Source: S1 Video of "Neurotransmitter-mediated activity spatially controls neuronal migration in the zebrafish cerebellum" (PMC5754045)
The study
The authors film neurons in the developing cerebellum and hindbrain of living, sedated zebrafish embryos, and use optogenetic tools, drugs and calcium sensors to ask what influences the movement of one population, the tegmental hindbrain nuclei neurons (THNs).

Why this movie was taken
It is the basic long-term overview of the region in an untreated embryo. The embryo carries atoh1a:KalTA/4xUAS-GFP, so GFP is made in cells in which the atoh1a promoter drives the Gal4 activator, including THNs. Embryos were embedded on their side in agarose and imaged by confocal microscopy at 28°C. Left panel: transmitted light, with the midbrain-hindbrain boundary (MHB) and upper rhombic lip (URL) labelled in the first frame. Right panel: GFP fluorescence in greyscale, same field. The printed clock gives developmental age, from 28 to 73 hours post fertilization (hpf); with 92 frames this is roughly 30 min per frame (calculated, not stated). Scale bar 100 µm. The embryo grows during filming, so tissue may shift.

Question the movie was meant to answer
Where are the GFP-labelled cells relative to the labelled landmarks, and how do their position, arrangement and brightness change, if at all, as the hindbrain develops?

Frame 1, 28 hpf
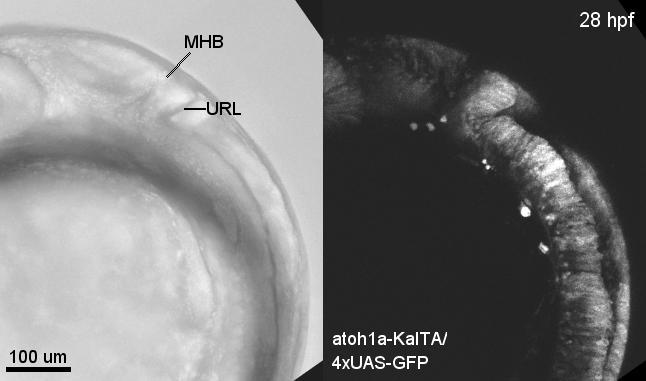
The upper rhombic lip is the dorsal germinal rim of the anterior hindbrain, just behind the midbrain-hindbrain boundary (MHB) and bordering the fourth ventricle. From other work, atoh1a-expressing progenitors here produce THNs early and cerebellar granule neurons later. THNs leave the lip, travel forward to the MHB and then turn ventrally toward the tegmentum. KalTA drives GFP through UAS, and because GFP is stable, cells can stay labelled after the atoh1a promoter quiets, so the signal can report lineage as well as current promoter activity. The movie asks where labelled cells go and how they assemble; this untreated embryo supplies the baseline.

At 28 hpf the hindbrain is still largely a neuroepithelium. GFP fills a folded sheet at the MHB and lip and continues along the hindbrain, with fine streaks across its thickness that fit elongated progenitors spanning the wall. The strongest expression lies behind the lip, while the midbrain is faint. Such broad labelling exceeds the expected atoh1a domain, so some is probably weak or leaky reporter expression. No distinct stream of neurons yet leads from the lip to a ventral cluster. The few isolated bright cells beneath the wall cannot be identified as THNs from position alone.

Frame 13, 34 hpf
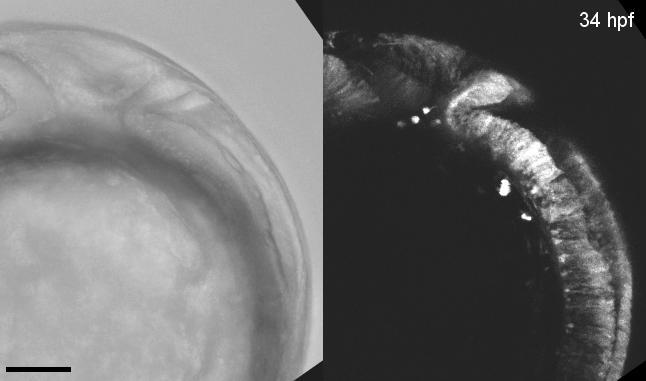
The cerebellar primordium is still folding, and the first sign of organisation along the expected THN route may be appearing. The lip and the wall behind it draw into a sharper hairpin as the lip lengthens into a slanted lobe. Neuroepithelial bending and growth around the ventricle probably drive this.

From about 30 hpf, GFP strengthens into a thin rim on the MHB-facing surface. It appears first near the ventral end, just above the bend, and reaches about halfway up the lobe by 34 hpf, while the lip itself shows no such edge. Early postmitotic neurons gathering where the route runs ventrally would fit, because a few THNs already lie along the MHB at 24 hpf and most migrate after 28 hpf [PMC6132429]. Promoter upregulation there or crowded progenitor endfeet in the tightening fold would fit too. No individual cell can be followed out of the lip, so migration is not yet shown.

The hindbrain wall behind the lip keeps its radial streaks and strong expression. The isolated bright cells below the wall mostly persist and drift forward with the wall; one small pair fades, through loss of focus or cell loss. None visibly joins the rim.

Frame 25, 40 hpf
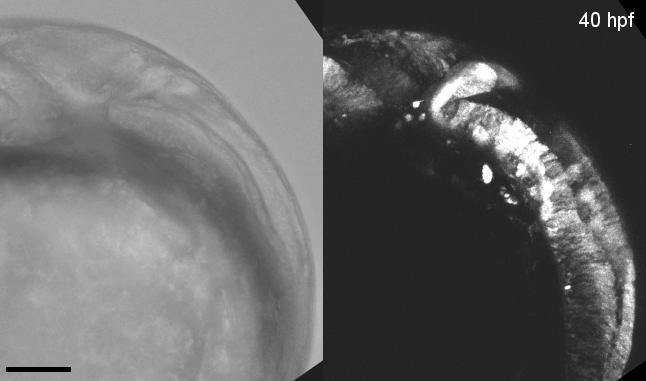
The cerebellar primordium is now accumulating strongly labelled cells or processes along the surface facing the MHB, the expected path of early THNs. The thin rim noted earlier thickens steadily into a broad bright band running from the lobe down to the bend, while the lobe itself also brightens. Neurons packing under the outer surface would fit. The hindbrain wall also gains label as it slides forward with growth, so rising GFP content in resident cells probably contributes to the band as well. The band still ends near the bend, and no cell can be followed out of the lip.

Behind the lip, the hindbrain wall loses its even radial pattern: bright clumps build up on its outer side, away from the ventricle, especially after 37 hpf. Newborn neurons settling in a mantle layer as neurogenesis proceeds would probably produce this. Dimmer labelled groups also appear dorsally, between the wall and the dorsal rim of the hindbrain, where atoh1a-expressing lower rhombic lip progenitors are expected [PMC6996848]. The isolated bright cells below mostly persist, and again none visibly joins the band.

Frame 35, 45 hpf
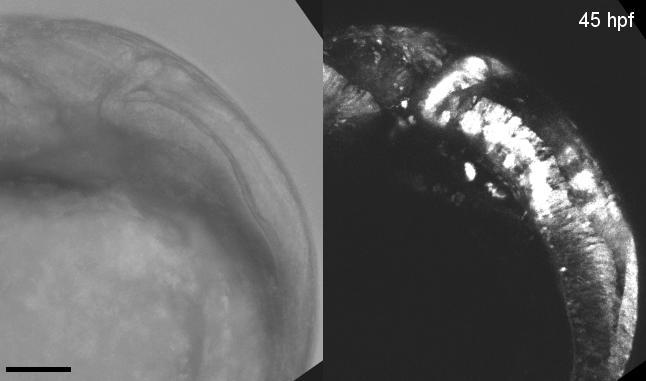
The cerebellar primordium keeps its labelled band along the MHB-facing surface while the ventricular side of the lobe loses label, so the band is more sharply set off. This fits labelled cells collecting under the outer surface, or GFP falling in the ventricular layer.

Just behind the bend, the most rostral hindbrain wall forms its first compact labelled spot. At about 42 hpf it emerges at the outer end of a grey radial column that spans the wall, and it persists to 45 hpf. That is how the clumps further back arose, so local hindbrain neurons are the likelier source; THNs reaching the end of their route are less likely, and no cell can be followed into the spot from the band.

Behind the lip, the hindbrain's labelled cells consolidate into intense, separate clumps, including one more dorsally, while small dark gaps open between streaks on the ventricular side. Continued neuronal differentiation and GFP accumulation probably sharpen this contrast. The caudal wall keeps its radial streaks and stays much dimmer, so differentiation may lag there, although its dorsal rim brightens. The isolated cells below move slightly forward along the neighbouring hindbrain wall, by under 10 µm, which differential growth could explain as well as migration.

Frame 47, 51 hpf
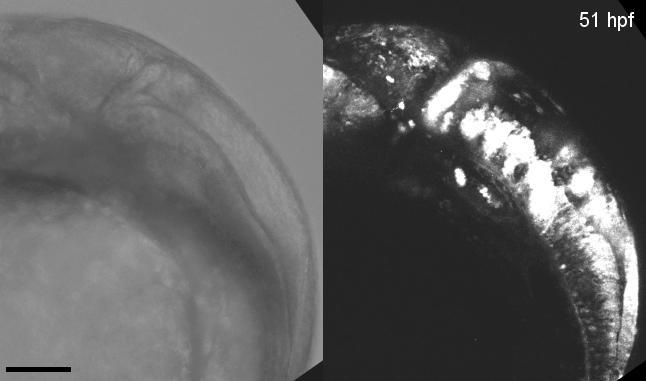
The cerebellar primordium is concentrating its label in the ventral half of the MHB-facing band. The ventral half stays thick and bright, while the stretch just short of the lip thins through the whole interval, its bright width falling from about 20 to 7 µm. This leaves a separate patch at the lip that shrinks only after about 49 hpf. In other work, THNs follow the MHB ventrally and form clusters [PMC6132429], so this dense ventral group is the best candidate here for a gathering cluster. Falling GFP or tissue tilting out of the focal plane could also thin the dorsal stretch. The spot behind the bend lengthens a little but stays separate from the band, as a local hindbrain group would. Between band and ventricle, the lobe's interior gains a diffuse grey signal, perhaps weakly labelled younger cells.

In the hindbrain, the ventricular-side streaks shorten and the bright masses become rounder, with the clearest dark gaps now on their ventral side; these masses may include progenitors as well as neurons grouping into nuclei. Fine lengthwise fibres become visible below them, probably axons of differentiated neurons. The dorsal rim of the caudal hindbrain and the midbrain also brighten, so reporter expression is rising outside the THN route. The isolated ventral cells keep their order but shift about 10 µm forward relative to the hindbrain wall; none joins the band.

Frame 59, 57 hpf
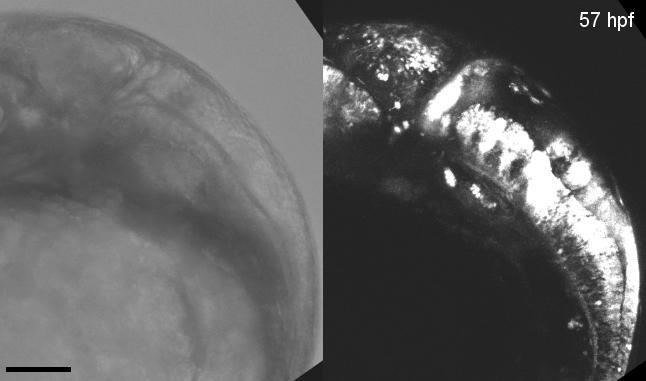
The cerebellar primordium keeps its strongest label in a compact ventral group along the MHB-facing surface while the lip end loses it. The group holds a length of about 70 µm. The dorsal patch shrinks through 55 hpf and is only grey by 57 hpf, fading where it sits instead of sliding down to join the group. Early THNs clearing the lip a few at a time, with few strongly labelled successors, would fit; fading in place also fits reporter decline or defocus. The group still ends near the bend. Because THNs are expected to cluster along the ventral MHB, stopping there does not count against its being a THN cluster, but GFP alone cannot identify it. The spot behind the bend does not enlarge.

The rostral hindbrain forms a serrated row of labelled cell groups, with dimmer gaps toward the lengthwise fibres, which become clearer, consistent with maturing axon tracts. Further caudally, the ventral streaks turn patchier, perhaps as differentiation spreads there.

More individually bright cells appear in the midbrain, suggesting expression outside the THN lineage. Short labelled profiles over the fourth ventricle also brighten; roof or skin cells are possible sources. The isolated ventral cells continue to slip slowly forward relative to the hindbrain wall.

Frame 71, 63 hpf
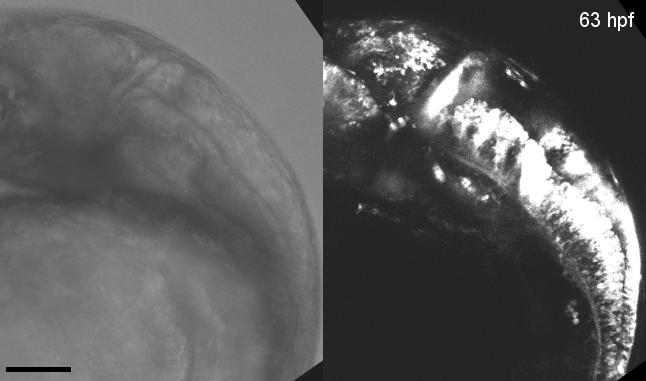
The cerebellar primordium holds its label in one dense group along the MHB-facing surface, and the group now begins to extend back toward the lip. Its thickness and ventral end barely change, but from about 60 hpf its dorsal end tapers into a narrow bright strand that reaches roughly 10 µm further dorsally by 63 hpf. The lip end, darkest at about 59 to 60 hpf, also starts to recover, though it stays mostly grey. Later atoh1a-derived cells entering the MHB surface would fit: in another reporter line, granule neurons leave the lip for the MHB from 48 hpf [PMC2766073]. A changing optical section through a tilting lobe could look the same. The small spot behind the bend dims into patchy grey tissue, through falling GFP, cell dispersal or defocus.

The hindbrain keeps its serrated cell groups, and the ventral fibres now read as a more continuous tract, consistent with axons being added or bundling. Further caudally, the wall brightens and its streaks fill in, so labelled cells or GFP are probably still accumulating there.

The isolated ventral cells keep their order while sliding about 10 µm forward relative to the hindbrain wall; the large foremost one looks smaller, perhaps leaving the focal plane. Near the yolk margin, faint specks appear from about 60 hpf and some are joined by thin processes by 63 hpf; their identity is unknown.

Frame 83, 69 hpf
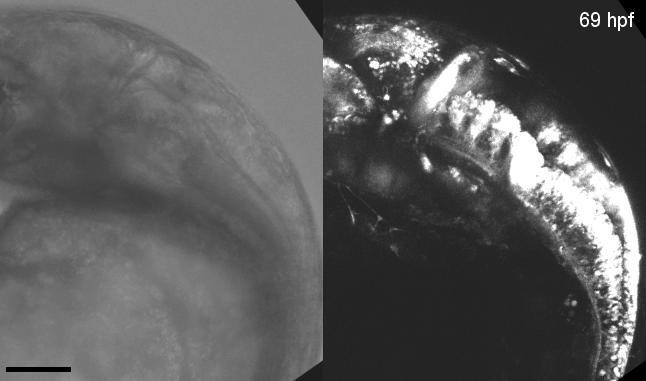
The cerebellar primordium keeps its dense labelled group along the MHB-facing surface, but the group's position on that surface is shifting dorsally. The narrow strand that began about 60 hpf becomes a continuous bright extension reaching close to the lip, while the ventral edge of the brightest label draws back about 5 µm from the neighbouring hindbrain, leaving a softer grey tail toward the bend. Later atoh1a-derived cells joining the dorsal end, perhaps of the granule lineage, could explain the extension; GFP loss or maturing cells leaving the plane could explain the ventral retreat. A tilting section or uneven growth would produce both ends of the shift together, so it is not evidence that cells migrate back toward the lip.

The rostral hindbrain retains its serrated groups and lengthwise tract, consistent with largely established nuclei and axon paths. Further caudally, the dorsal cell group shrinks and dims, perhaps through reporter decline or defocus, while a thin fibre line stays visible along the wall's ventral edge.

The isolated ventral cells slide a further 10 µm or so forward relative to the hindbrain wall. Near the yolk margin, the thin branched processes lengthen and change shape from hour to hour; they could be peripheral neurites or branched motile cells, but their identity is unknown.

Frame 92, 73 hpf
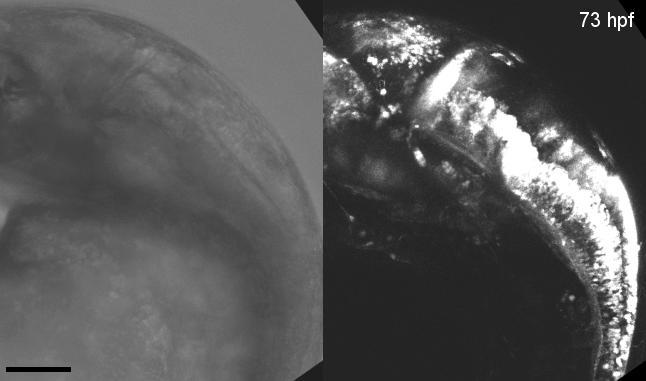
The cerebellar primordium keeps its dense labelled group along the MHB-facing surface, and the dorsal extension persists and widens, so bright label now runs almost to the lip. This supports a lasting change over a brief fluctuation. The brightest label at the ventral end stays slightly withdrawn and grades into a grey tail near the bend. Later atoh1a-derived cells, perhaps granule-lineage, could fill the dorsal stretch, but a tilting section remains possible, and no cell can be followed out of the lip.

In the rostral hindbrain, some labelled groups dim modestly and their gaps soften, while the large group behind them stays intense. The lengthwise tract remains visible and looks only slightly fainter, so a small shift in focal plane is as likely as falling GFP.

The isolated ventral cells keep their order and continue to slide forward relative to the hindbrain wall. Near the yolk margin, the branched processes lose their earlier spread and leave beads and thin lines, through retraction or defocus.

Overall, this movie shows label building along the MHB-facing surface, concentrating in its ventral half as the lip dims, and later extending back toward the lip. The dense ventral group lies where THNs are known to cluster; the migration of single cells into it is not resolved.

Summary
The atoh1a reporter marks rhombic-lip derivatives through stable GFP, along with many other hindbrain cells. At 28 hpf, GFP fills a folded neuroepithelium with elongated, wall-spanning profiles and no distinct ventral cluster. From about 30 hpf, label builds along the MHB-facing surface of the cerebellar primordium, first just above the bend and then upward, forming a broad band by 40 hpf. From about 44 hpf the stretch short of the lip thins, and between 49 and 57 hpf the remaining lip patch fades in place. This leaves a dense ventral group about 70 µm long, where THNs are known to cluster along the MHB [PMC6132429]. From about 60 hpf, bright label extends back toward the lip, the ventral edge draws back slightly, and the group spans about 85 µm by 73 hpf.

Meanwhile, the hindbrain wall breaks up into bright clumps (37–51 hpf), then serrated groups. Fibres, probably axons, appear ventrally by 51 hpf and look more continuous by 63 hpf. The dorsal rim of the caudal hindbrain brightens strongly until about 60 hpf. Differentiation, reporter accumulation and tissue growth probably drive these changes together.

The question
The movie answers it partly. Labelled cells are clearly placed: they occupy the lip and hindbrain wall at 28 hpf, line the MHB-facing surface at 40 hpf, concentrate ventrally there at 51–59 hpf, and extend dorsally again by 73 hpf. Brightness rises overall but unevenly; near-saturated signal limits comparison within the brightest groups.

The movie does not show how the pattern arises. No cell can be followed out of the lip: labelling is dense and frames are half an hour apart. The small spot behind the bend, seen from about 42 hpf, arises within a radial column of the hindbrain wall and is probably local. Migration fits the ventral concentration. In the authors' drug comparison, where this embryo is the control, a hexamethonium-treated embryo keeps broader label reaching toward the lip and forms no comparable dense ventral group; that supports migration, though it is one embryo per condition. Reporter changes and a tilting section could still contribute, and GFP alone does not identify THNs.

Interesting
1. The isolated cells beneath the hindbrain approach the MHB bend. The most conspicuous one moves with the wall until about 40 hpf, then slides roughly 60 µm forward relative to it by 73 hpf. Because the cells keep their order, head straightening or differential growth is more likely than individual migration. I am fairly sure of the shift, but not of their identity. Tracking nuclei in three dimensions with ganglion and neural-crest markers would test this.

2. Label returns toward the lip after 60 hpf. This could reflect a later, perhaps granule-lineage, wave: granule neurons leave the lip for the MHB from 48 hpf in another line [PMC2766073]. Confidence is low, because the whole bright group also shifts about 10 µm dorsally relative to the neighbouring hindbrain, which a tilting section or growth could cause. Photoconverting lip cells at 55 hpf and imaging full stacks with a granule-cell marker would decide.

3. The rostral hindbrain divides into serrated groups with a persistently intense block behind them. Similar serrations appear in the drug-treated embryos, so they are not peculiar to this fish. This could reflect segmental organisation or uneven reporter expression. I am confident of the pattern, not its cause. Rhombomere markers and atoh1a in situ hybridisation would separate these explanations.

